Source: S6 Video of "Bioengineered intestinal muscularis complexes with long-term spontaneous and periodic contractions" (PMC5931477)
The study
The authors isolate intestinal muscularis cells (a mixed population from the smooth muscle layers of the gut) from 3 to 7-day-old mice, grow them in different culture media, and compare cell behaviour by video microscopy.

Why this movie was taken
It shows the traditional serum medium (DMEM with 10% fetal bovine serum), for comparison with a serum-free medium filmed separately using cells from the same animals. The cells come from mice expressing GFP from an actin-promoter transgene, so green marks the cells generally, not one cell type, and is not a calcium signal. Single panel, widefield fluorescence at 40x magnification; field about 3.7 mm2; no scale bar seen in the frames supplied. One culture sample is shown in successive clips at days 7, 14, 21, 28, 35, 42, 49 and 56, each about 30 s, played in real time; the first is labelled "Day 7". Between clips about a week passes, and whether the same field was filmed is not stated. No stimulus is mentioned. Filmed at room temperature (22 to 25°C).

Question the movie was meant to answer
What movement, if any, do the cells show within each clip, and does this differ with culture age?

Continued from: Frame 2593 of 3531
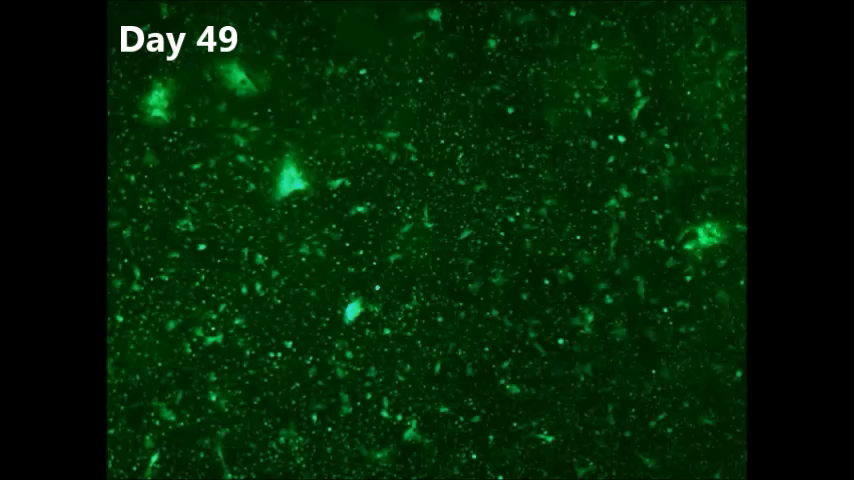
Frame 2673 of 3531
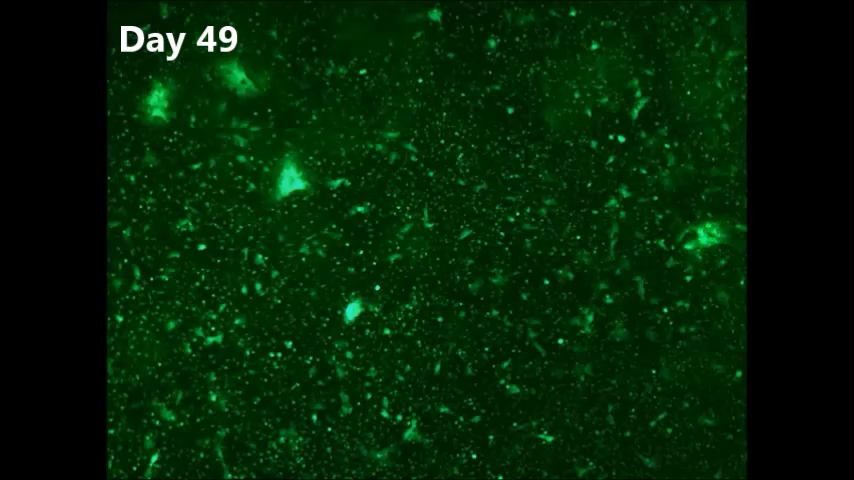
The day 49 survivors stay mechanically quiet over these roughly 5 s. The triangular cluster keeps its drawn-out corners, and the ragged cluster near the culture's far side keeps the thin arched process that encloses a dim gap. A process like that should flatten or widen the gap if the cells pulled on it. With moments just under a second apart, a visible shortening lasting a second or more should have shown, although a slow rhythm at room temperature could still have its next beat later in the clip.

The small rounded cells do not drift or rock either, so most probably remain attached. That tempers my suggestion that they were close to detaching, though dead cells stuck to the dish would behave the same. The clusters' corners and processes therefore probably reflect static tension or a shape fixed by old adhesions, without phasic, calcium-driven activation of myosin.

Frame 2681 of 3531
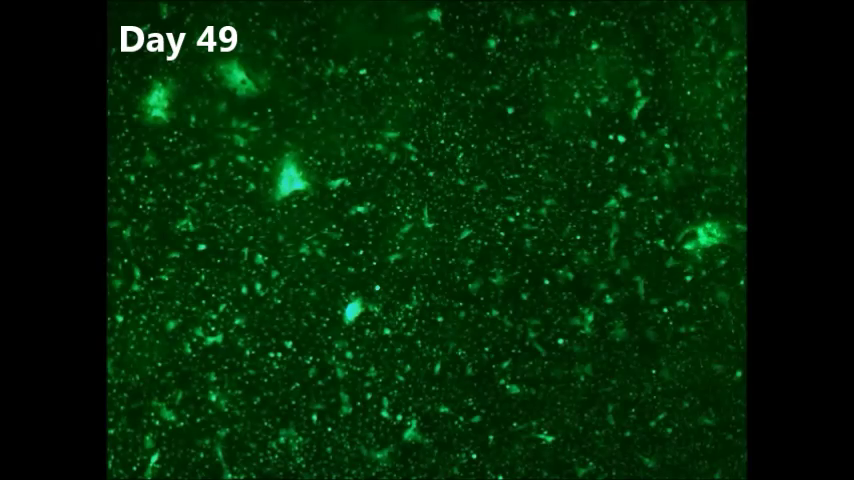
The day 49 survivors do not move over this further half second or so: the triangular cluster keeps its corners, the small elongated cell beside it keeps its distance, and the small round dim spot inside one ragged cluster, perhaps a vacuole or a gap between cells, neither narrows nor opens. The slightly crisper signal affects the cells and specks across the field together, without displacement, so it is video processing rather than a change in GFP or cell shape.

So short an interval could catch only the start or end of a smooth muscle contraction, which usually takes a second or more, so it adds little against slow beating at room temperature. The cells still look statically held by adhesion, whether they are alive and resting or no longer excitable; the rest of the day 49 clip must test for slower rhythms.

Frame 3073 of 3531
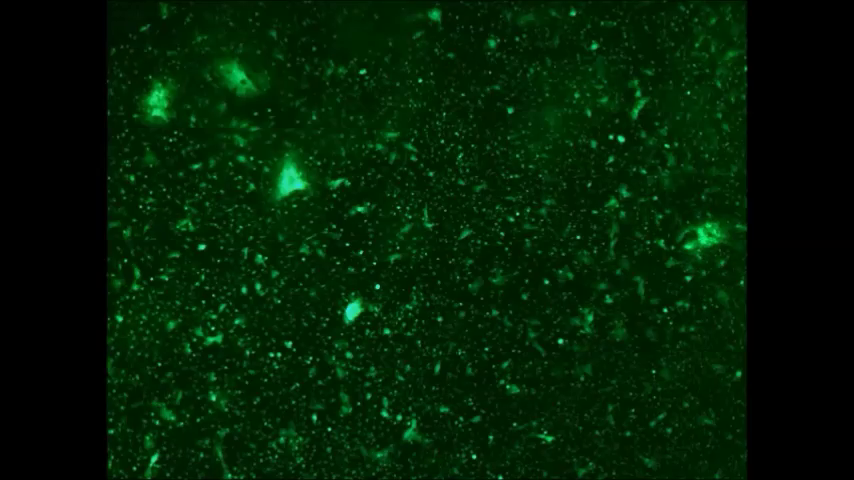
The day 49 survivors show no slower rhythm over roughly 26 s, essentially the rest of this clip. The triangular cluster neither draws in its corners nor relaxes, the straight margin of the cluster with the round dim spot does not bow, and the arched process keeps its gap. The modest dimming is shared by cells and background and displaces nothing, so it reports no change in shape or calcium.

At moments less than half a second apart no attached cell shifts by more than about 2 µm, so a contraction lasting a second or more should have shown. This makes visible beating unlikely here, apart from beats rarer than the clip could catch.

The absence of visible beating therefore spans day 7 to day 49, while the tissue's architecture changed greatly. That fits cells that had no visible phasic contraction from the first clip better than a gradual decline; they may never have resumed it after isolation, perhaps because serum altered the smooth muscle or ICC pacing was lacking. Coolness would not explain it alone, since the serum-free cells beat at day 49 at room temperature.

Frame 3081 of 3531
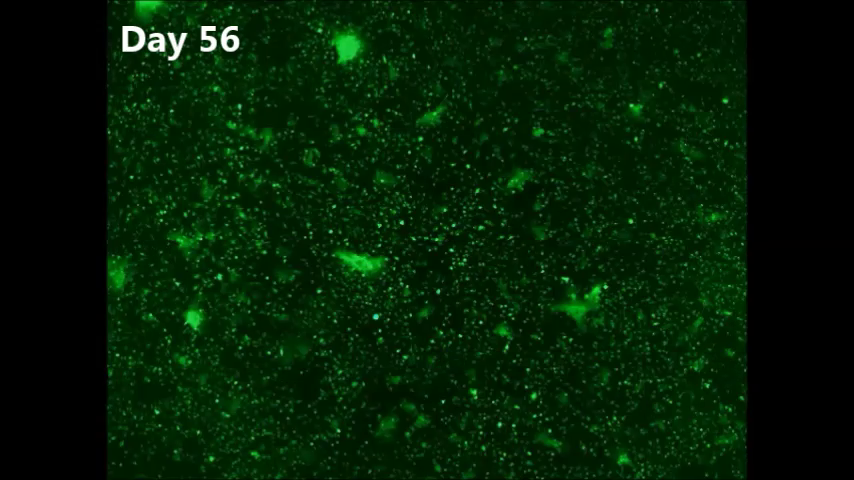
By day 56 the culture has apparently lost more of its small spindle-shaped cells, leaving a few GFP-bright cells or clusters among abundant fine specks. Most specks are only a few micrometres across, too small for spread cells, so they are probably fragments shed by dying cells, although some could be autofluorescent debris or fine matrix. Death and detachment outpacing division would produce this mix, but a different field or altered exposure could too.

The largest survivors do not fit a steady shrinkage: one elongated patch and one with several pointed arms each span roughly 170 to 180 µm, more than the largest at day 49. Their drawn-out tips suggest attachment at a few sites under actomyosin tension, or a shape left by old adhesions, while a more compact cluster has probably rounded up through cell-cell adhesion.

The day 49 cells showed no contraction up to the last moment sampled. The first fraction of a second at day 56 is too brief to test for beating.

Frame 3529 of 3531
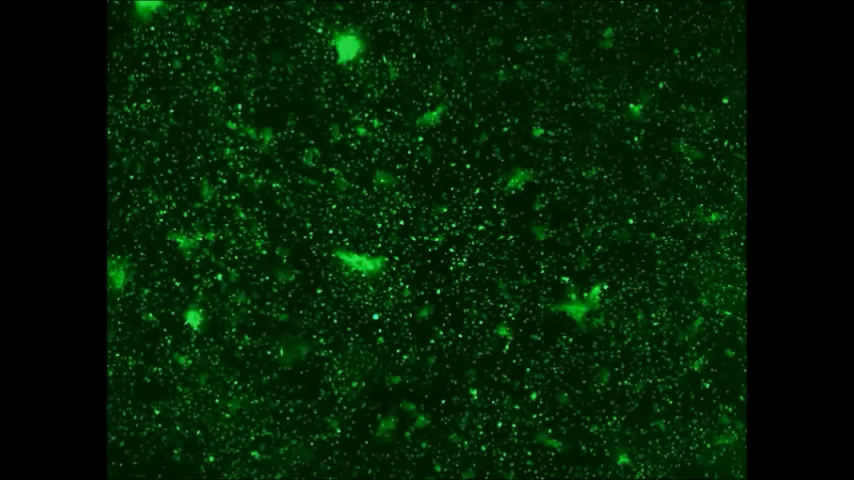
The day 56 attached survivors stay mechanically quiet over roughly 30 s, so the culture shows no visible contraction at any age filmed. The multi-armed patch keeps the angles between its arms, the elongated one keeps its tapered ends, and a ring-like cell or cluster with a dim centre neither closes nor widens. Most fine specks stay put, so they are probably settled on or stuck to the dish, but a few creep past their neighbours, and a blurred body above the focal plane glides more than 200 µm during the clip. That steady drift, without any shape cycle, is probably a loose clump or debris carried by the medium, which supports shedding rather than cell activity.

What motion the attached tissue made was apparently slow: cords, retraction and compaction over weeks, as tonic actomyosin tension would produce, then probably cell loss. Synthetic-state smooth muscle, poor ICC pacing or fibroblast takeover could each explain the missing beats, and death could add to them late. Cool conditions are unlikely to be the cause, because the serum-free cells still beat at day 56 at room temperature.

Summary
Intestinal muscularis cells can shorten quickly, when ICC slow waves open smooth muscle calcium channels and activate myosin, or pull slowly through tonic actomyosin tension. Only changes consistent with slow pulling appeared here, and they are inferred between weekly clips that may show different fields. At day 7 the cells formed a nearly continuous sheet of aligned bundles. By day 14 they had gathered into cords around dim areas, and by day 21 into one thick mass against the presumed well wall, probably after tension exceeded adhesion. By day 28 the mass was a smooth dome with about a third less projected area. From day 35 to day 56 the fields held only scattered cells and clusters, with abundant fine specks late on, probably because cells were lost, although the mass may have persisted elsewhere. Within every clip (about 25 to 32 s) the attached cells stayed still; at day 56 some loose material drifted. Cells from the same animals in the serum-free muscularis medium, also filmed at room temperature, beat at every age, so coolness alone does not explain the stillness. Serum-induced loss of the contractile state, weak ICC pacing, fibroblast overgrowth or, late on, failing health could.

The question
Yes, for this field of view. The attached cells showed no visible contraction within any clip, and this did not differ with culture age, although their organisation changed greatly. At moments less than half a second apart, no attached structure shifted by more than about 2 µm at day 7 (frames 1 to 425), day 14 (441 to 873), day 21 (889 to 1233), day 28 (1265 to 1657), day 35 (1681 to 2105), day 42 (2129 to 2577), day 49 (2593 to 3073) or day 56 (3081 to 3529). The only movement was a blurred body above the focal plane and a few specks drifting at day 56, probably carried by the medium. The serum-free culture filmed at the same ages moves clearly: a few spots about every 8 s at day 7, then about half of the field or more from day 14 to day 56. Beats rarer than one per clip, smaller than about 2 µm, or outside the field could be missed. One sample per medium cannot show how general the difference is.

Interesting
1. The sheet became cords, then apparently one mass, between days 7 and 21. Tonic actomyosin pull may have detached it without any beating; in other smooth muscle cultures, multilayered sheets tear off the dish by contractile force, and blebbistatin slows this (PMC10008632). I am moderately sure, because the field may differ and handling could have peeled it. Time-lapse of a marked field between days 14 and 21, with and without blebbistatin, would test this.

2. The mass apparently rounded and lost about a third of its area between days 21 and 28. Surface tension from cortical actomyosin and cell-cell adhesion could do this, but so could cell death or a turn of the mass. I am fairly sure of the smaller area, less of the cause. Volume imaging with viability and hypoxia dyes, plus Rho kinase inhibition, would separate these.

3. Serum culture lacked visible beating from the first clip, yet in another movie of the same study cells kept 4 days in serum, then passaged into the muscularis medium for 14 days, contract strongly. Early serum exposure may therefore suppress beating reversibly; this is a guess, since those cells were not filmed before the switch. Moving serum cultures to the muscularis medium at successive ages, with calcium imaging and staining for smooth muscle myosin, KIT, PDGFRα and neuronal and glial markers, would show when recovery is lost and which cells remain.

